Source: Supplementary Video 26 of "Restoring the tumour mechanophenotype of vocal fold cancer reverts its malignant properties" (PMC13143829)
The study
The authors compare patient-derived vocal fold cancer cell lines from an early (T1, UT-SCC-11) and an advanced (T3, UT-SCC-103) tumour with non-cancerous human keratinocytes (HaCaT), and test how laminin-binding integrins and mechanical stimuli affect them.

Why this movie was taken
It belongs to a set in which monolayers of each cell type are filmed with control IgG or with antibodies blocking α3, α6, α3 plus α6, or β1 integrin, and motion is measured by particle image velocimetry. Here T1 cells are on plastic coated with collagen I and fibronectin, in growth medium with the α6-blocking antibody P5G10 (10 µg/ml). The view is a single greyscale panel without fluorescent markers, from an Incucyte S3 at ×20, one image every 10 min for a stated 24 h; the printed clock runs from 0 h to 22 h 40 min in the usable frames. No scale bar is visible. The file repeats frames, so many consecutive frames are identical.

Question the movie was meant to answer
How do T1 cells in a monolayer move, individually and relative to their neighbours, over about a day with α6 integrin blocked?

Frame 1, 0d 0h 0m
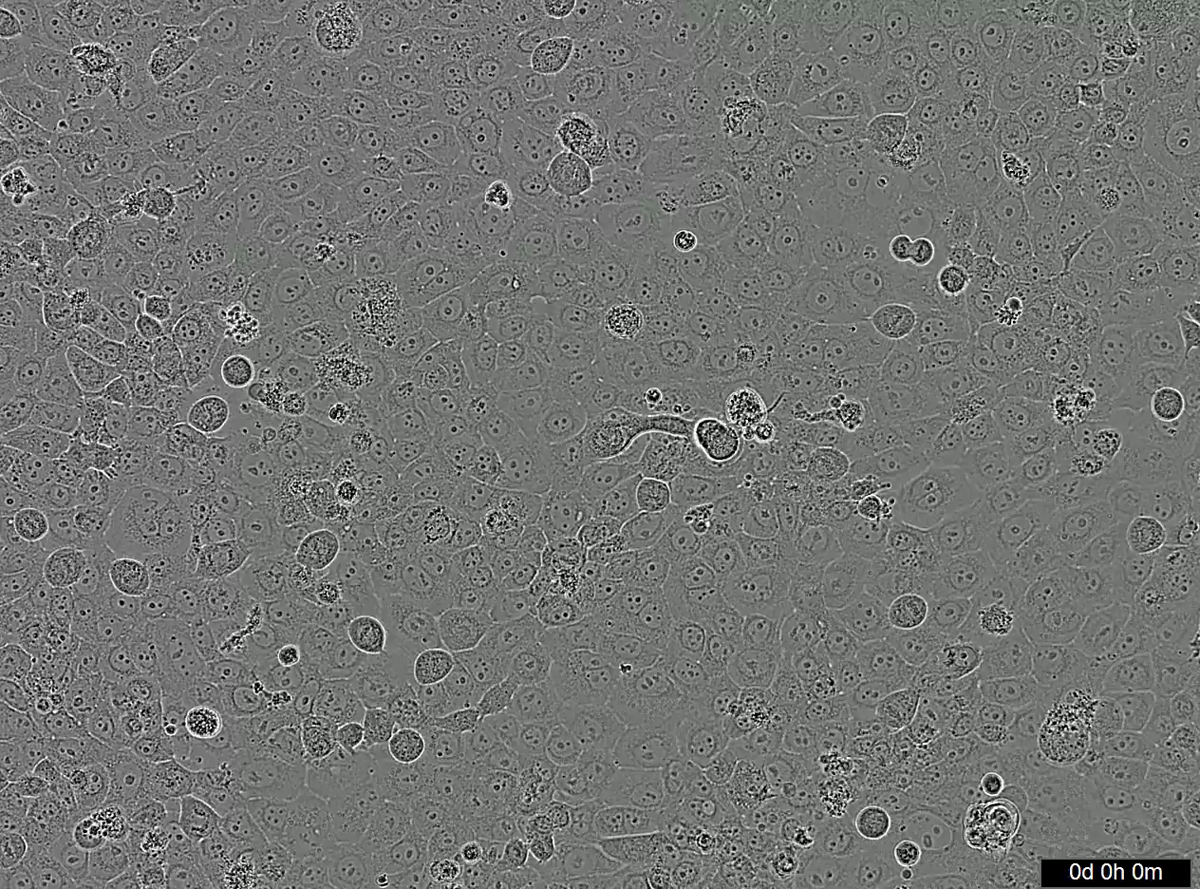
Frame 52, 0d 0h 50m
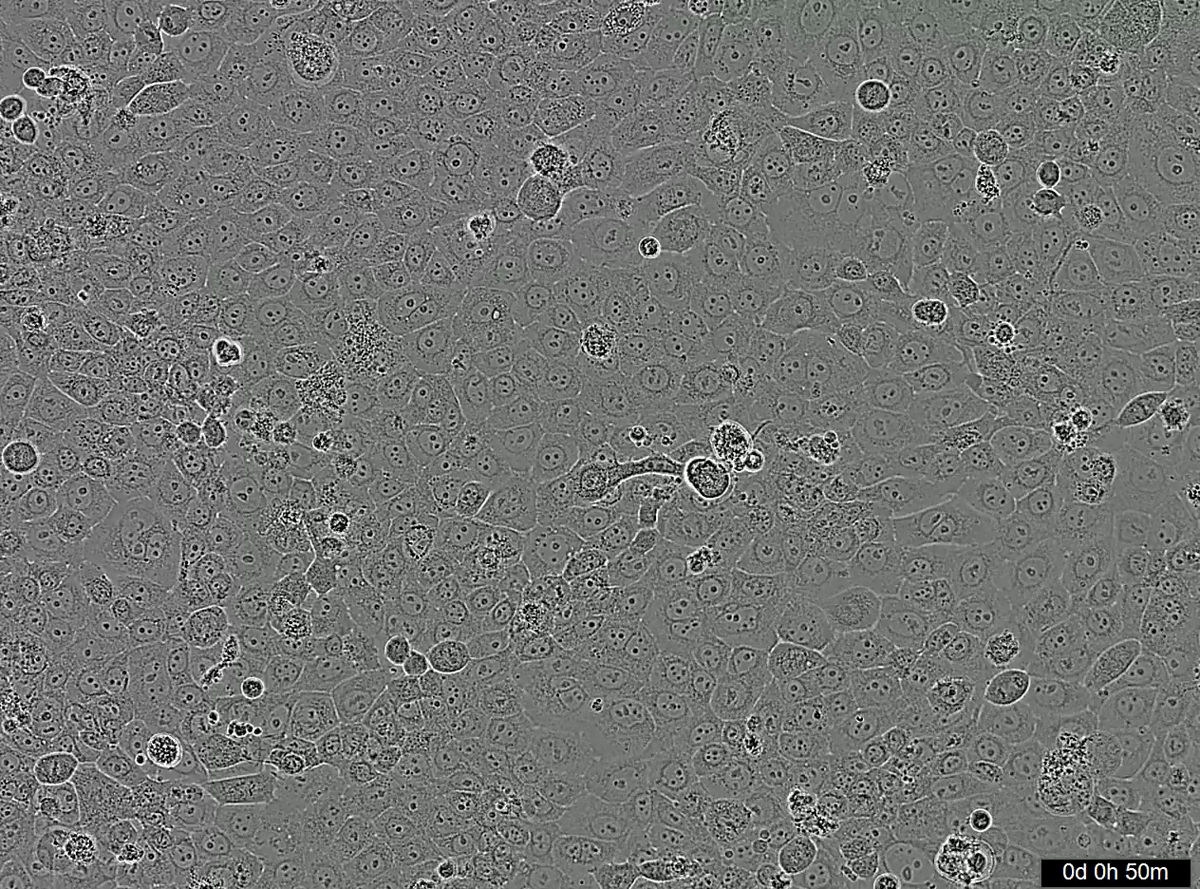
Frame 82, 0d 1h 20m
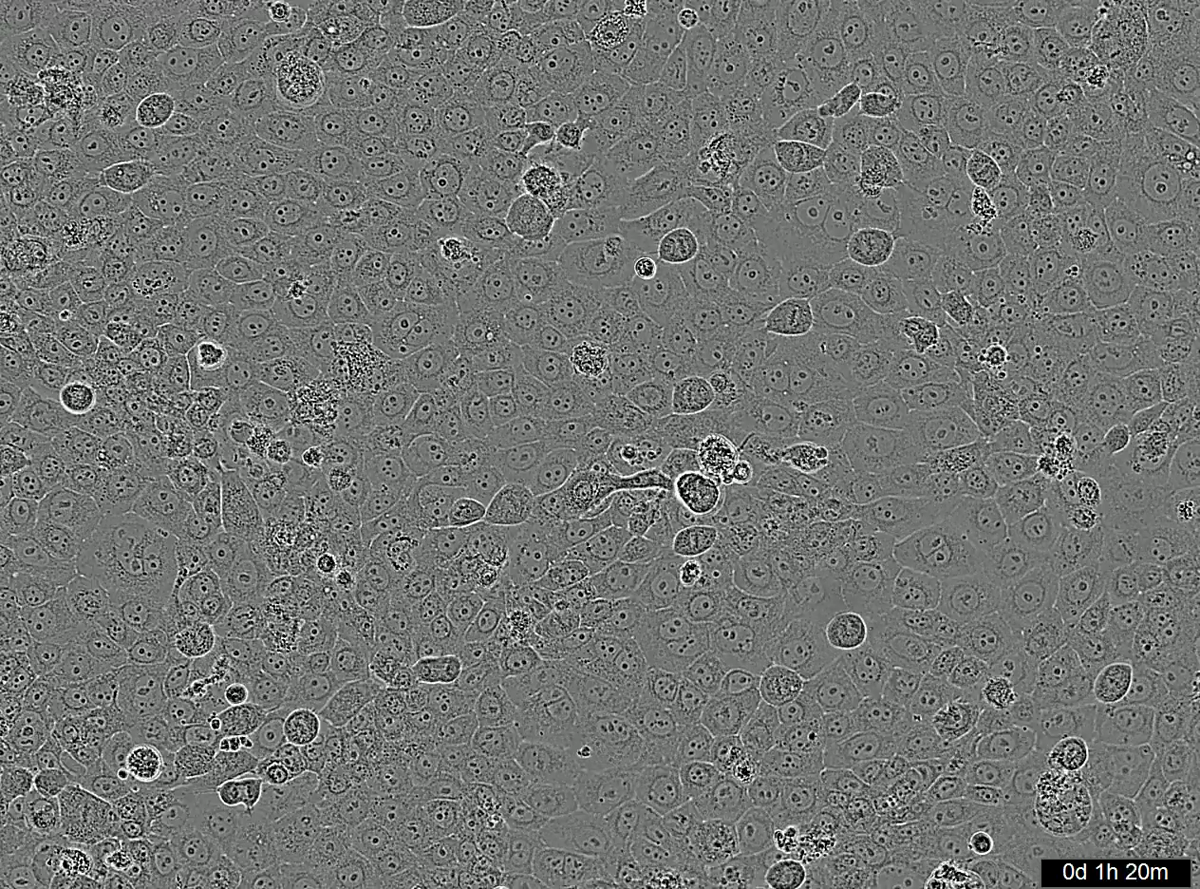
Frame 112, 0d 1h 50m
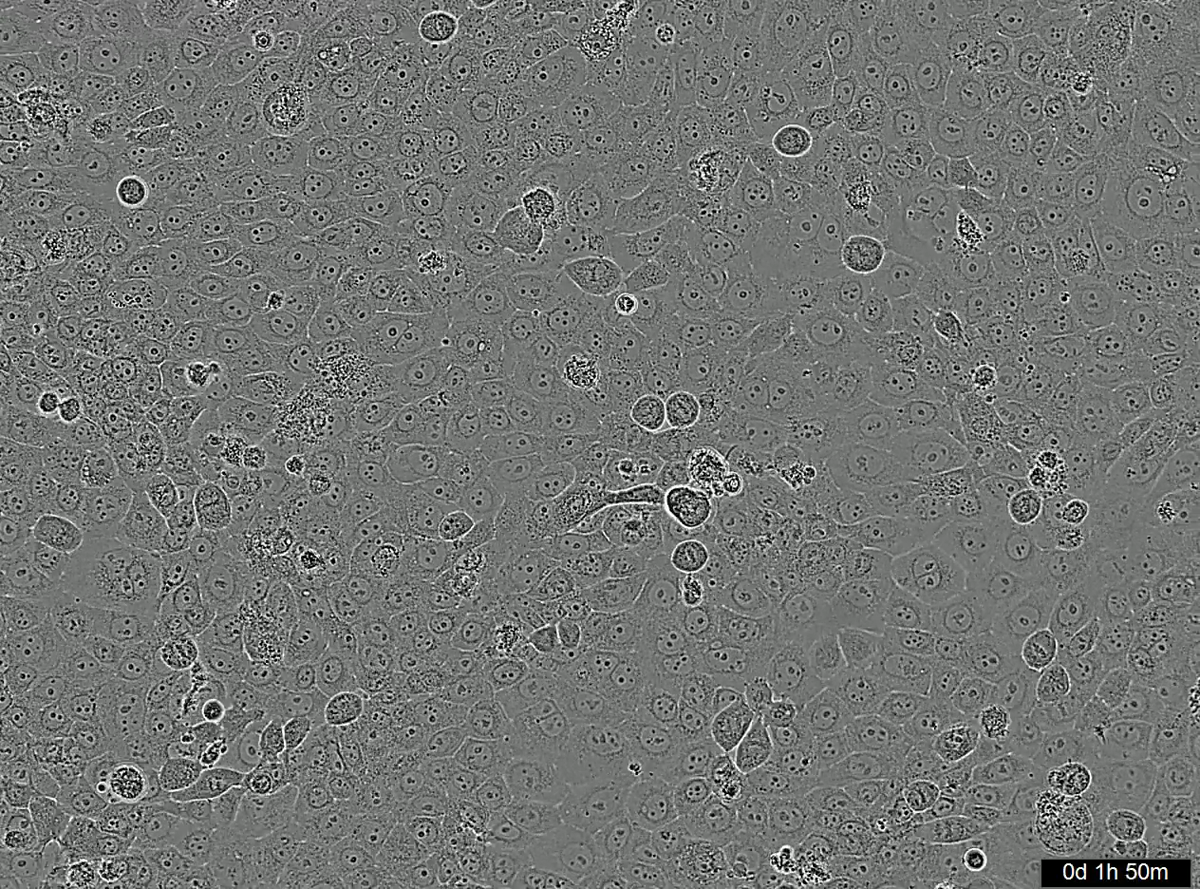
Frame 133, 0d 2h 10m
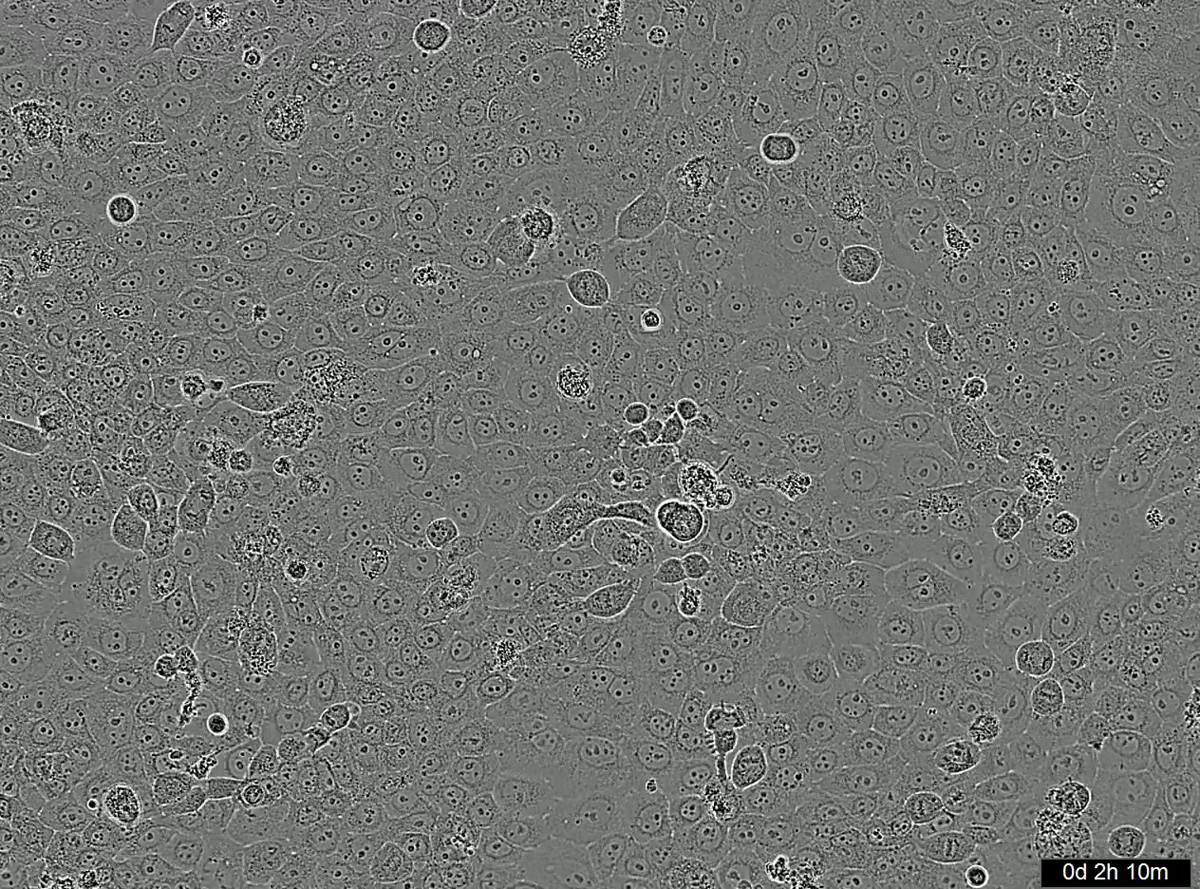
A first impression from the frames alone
Cell-in-cell-like body forms slowly, persists for hours, then its dark core moves to the rim. Seen: one oval body with a faint outer rim shows two lobes by about 5 h. From about 8 h it holds a compact dark sphere inside a pale body, and the sphere moves to the margin after about 17 h. It rides with the sheet throughout and never spreads or divides. Established: entosis and engulfment of dying cells can give a vacuole with a condensed inner cell. Inference: the late shift could be release or incomplete digestion of the inner cell, collapse of the vacuole, or one dying cell pushing its condensed remains out beside a large swelling. The whole sequence within one trackable structure makes it worth testing.

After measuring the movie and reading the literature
Dense ball creeps around a pale rounded cell
In one object in one film of early vocal fold cancer cells, half of a two-part rounded body shrinks into a dense, off-centre ball that moves around the edge of its pale partner for about 12 hours, and the film cannot show whether the ball was ever inside it.

What cannot be decided comes first. Whether one cell was ever inside another needs z-stacks or two labels, and death needs a marker; this film has neither. Everything below concerns one object in one movie.

Seen: a two-lobed rounded body can be followed from the field centre to the left edge for over 20 h. At 3-5 h an inner contour makes it look like a round cell capped by a crescent. By 6.5 h the upper-left lobe is separate and dark, and over the next hours it becomes a compact sphere; its grey level falls from about 95 to 55-61. The pale partner keeps its outline.

The first reader's account needs correction. The dark core was always eccentric: 0.71 of the pale radius at 8-12 h, 0.50 until 17.5 h, then 0.68-0.85. Part of it lay outside the fitted outline in 7 of 7 sampled times at 8-12 h, in 0 of 8 at 13-17.5 h, and in 4 of 4 later. The late shift outward is therefore real but not the first overlap with the rim. The core also travelled about 150° round the periphery, fastest at about 16-17.5 h. The pale interior showed little net turning until 16 h, and partial turning afterwards; the sheet around it turned little, on weak correlations. A neighbour divided against the body in the fast phase, but acceleration starts slightly before that cell is fully rounded, so this is one coincidence and no cause.

Explanations stay close. A doublet whose one half condenses and slides round the other (45%) fits the two initial lobes, the outline visible through the dark lobe, and the early overlap with the rim. Entosis with partial exit (30%) fits the crescent contour and the hours when the core projects wholly inside; that measurement went against my preference. A single dying cell with a blister (20%) is also possible.

In other movies, 0 of 5 show this sequence. Four of five contain loosely similar ring or crescent figures, the best in T1 anti-β1 and anti-α3α6, and IgG has one side-by-side doublet. Frequencies were not measured, so no effect of α6 blockade is claimed.

The source paper uses these films for collective motion; Figs 3 and 4, Extended Data Figs 4 and 5 and the searched supplements do not report the event. The nearest paper, PMC5624876, already describes entosis and exit in adherent A431 and MCF7 cells. Only the circumferential travel, in one unproven case, is left as possibly new.

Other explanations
1) Entosis or engulfment, inner death, partial exit: about 30%. FOR: crescent contour; 8 of 8 sampled times at 13.2-17.5 h wholly within the outline; exit seen in 4 of 13 followed MCF7 entotic cells; more convincing crescent-and-core figures in T1 anti-β1 and anti-α3α6 movies. AGAINST: no entry event; no clear vacuole gap round the core; partly outside in 7 of 7 sampled times at 8.2-12.3 h, before the supposed exit; the lobe that condenses is the outer cap.
2) One dying cell with condensed body and large blister: about 20%. FOR: dense bodies beside pale balls also occur in IgG; ballooning in secondary necrosis is established. AGAINST: pale part is granular, intact for over 12 h; two lobes precede condensation by hours.
3) Loose corpse or debris resting on a rounded cell: about 5%. AGAINST: the dark body arises continuously from a lobe of the object.
Artefact (repeated frames, drift, focus): not sufficient; surrounding cells stay in focus in the same crops.

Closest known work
NEAREST, PMC5624876 (opened in passages): entosis stages in adherent A431 and MCF7 monolayers; round inner cell, crescent host nucleus, stages of about 1, 7, 3, 3, >24 h; 9 of 13 inner cells degraded, 4 exited. Same: appearance, hours-long course, squamous line, possible exit. Differs: enclosure proven there, not here. Left as new: only the roughly 150° circumferential travel of a condensed body in 1 object, not found in the passages I read.
PMC5505699 (opened in passages): mitosis-driven entosis in adherent 16HBE; β1 integrin loss did not induce it. Differs: entry captured there.
PMC7563411 (opened in passages): review; entosis and prognosis in head and neck squamous carcinoma; inner cell may leave.
PMC5216131 (opened in passages): DFNA5-driven ballooning after apoptosis; basis for rival 2; different cells.
Searches for UT-SCC cell-in-cell and inner-cell rotation gave no direct match.

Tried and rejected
Dark-blob detector: finds the target but mostly debris elsewhere and misses crescent figures, so no rates. Core area before 8 h jumps 0-348 px: discarded. Frame 391 circle fit (offset 1.09): excluded because the detector picked another point of the dark body. Backward tracks in other movies that ran along the image edge: ignored. Whole-object rolling: not supported for 10.7-16 h, partly compatible for 16.2-18 h. Rotation of the surrounding sheet as the cause: not supported, but low correlations make this weak. My earlier wording that neighbour contact helped the core move is withdrawn to a single coincidence.

